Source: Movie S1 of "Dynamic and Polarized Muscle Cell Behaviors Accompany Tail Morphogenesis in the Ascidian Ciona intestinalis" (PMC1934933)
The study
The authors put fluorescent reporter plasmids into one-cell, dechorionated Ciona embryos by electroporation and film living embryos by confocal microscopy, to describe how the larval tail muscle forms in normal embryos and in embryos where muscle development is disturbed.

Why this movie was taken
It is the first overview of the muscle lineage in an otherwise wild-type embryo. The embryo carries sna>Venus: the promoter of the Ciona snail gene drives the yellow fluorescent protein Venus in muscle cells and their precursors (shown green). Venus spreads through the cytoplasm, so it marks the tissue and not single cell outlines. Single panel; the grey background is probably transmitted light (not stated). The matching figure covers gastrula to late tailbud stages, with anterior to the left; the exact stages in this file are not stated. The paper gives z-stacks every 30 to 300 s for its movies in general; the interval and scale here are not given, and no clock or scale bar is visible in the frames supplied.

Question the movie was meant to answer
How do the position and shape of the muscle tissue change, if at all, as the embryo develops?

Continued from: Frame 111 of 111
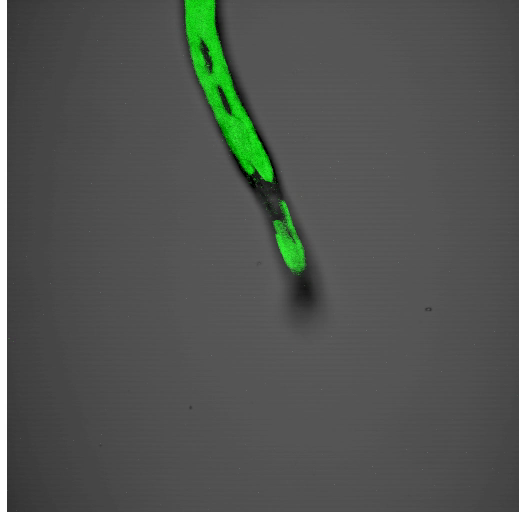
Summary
The embryo turns two early-specified muscle blocks into the long paired bands of a swimming tail. No clock is shown, so times are frame numbers. In frames 1-9, the Venus-labelled blocks draw together at the midline without lengthening. By frame 23 the labelled tissue is spreading along the flanks, although roll or focus may contribute. By frame 37, tail extension has begun, and the bands flank an unlabelled core, probably mainly notochord. In frames 37-89, the tail and bands lengthen while the trunk hardly grows. The sudden broadening or joining in frames 57 and 63 comes from shifts of the sample or field during a stack, not from the muscle. After correction for magnification drops between frames 72 and 80, the bands also narrow, clearly by frame 89. In other ascidian work, notochord intercalation drives much of this extension, so the muscle may be partly carried along. A separate labelled cap rides outward near the tail tip and elongates. The recording was probably reset between frames 89 and 90, with an unknown time missing. From frame 90, jagged scan distortions indicate rapid tail movements, probably muscle contraction, in bouts that quiet by frame 111.

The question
The muscle changes greatly in position and shape. Two compact posterior blocks (frame 1) converge (frame 9), come to lie along the flanks (frames 23-37) and become long, slender bands beside the axial core (frames 45, 68 and 89). Corrected for magnification, they lengthen roughly four- to fivefold, though roll and curvature make this approximate. The movie answers clearly at tissue level up to frame 89. It only partly explains how: cytoplasmic Venus cannot separate cell elongation from rearrangement, or active muscle shaping from passive stretching by its neighbours. Other evidence favours a large part for cell elongation: a membrane-labelled companion embryo shows single muscle cells lengthening along the tail, and muscle cells do not divide during extension while their nuclei move apart [PMC8688927]. After frame 90 the trunk is out of the field, so further growth cannot be judged.

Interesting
1. A nearly unlabelled gap separates the bands from the forked tail-tip cap (frames 89-111). It may be A-line muscle with weak snail-promoter activity, with b-line muscle behind. A companion embryo has a similar gap before a labelled tip group, so mosaic plasmid inheritance is less likely but not excluded. The gap is certain; its identity is not. Many embryos, a general muscle marker and lineage tracing would decide.

2. Labelled blocks remain in the posterior trunk while the bands extend (frames 57-89). They are probably mesenchyme retaining Venus from earlier snail activity: companion embryos show many small labelled cells at this place, unlike the few large muscle cells of the tail. I am fairly sure they behave differently from tail muscle, and moderately sure of their identity. Mesenchyme markers and membrane-labelled lineage tracing could test this.

3. Fast movement is present from frame 90, in brief bouts with alternating and one-sided teeth, but its onset fell in or before the break in recording. In other work, one-sided flicks in tailbuds give way to alternating swimming in the larva, both tied to one pair of motor neurons [PMC9880257], so the mixture here could mark that transition. I am fairly confident of movement, but not of its trigger. High-speed imaging with calcium reporters in muscle and motor neurons, plus cholinergic blockers, would test it.

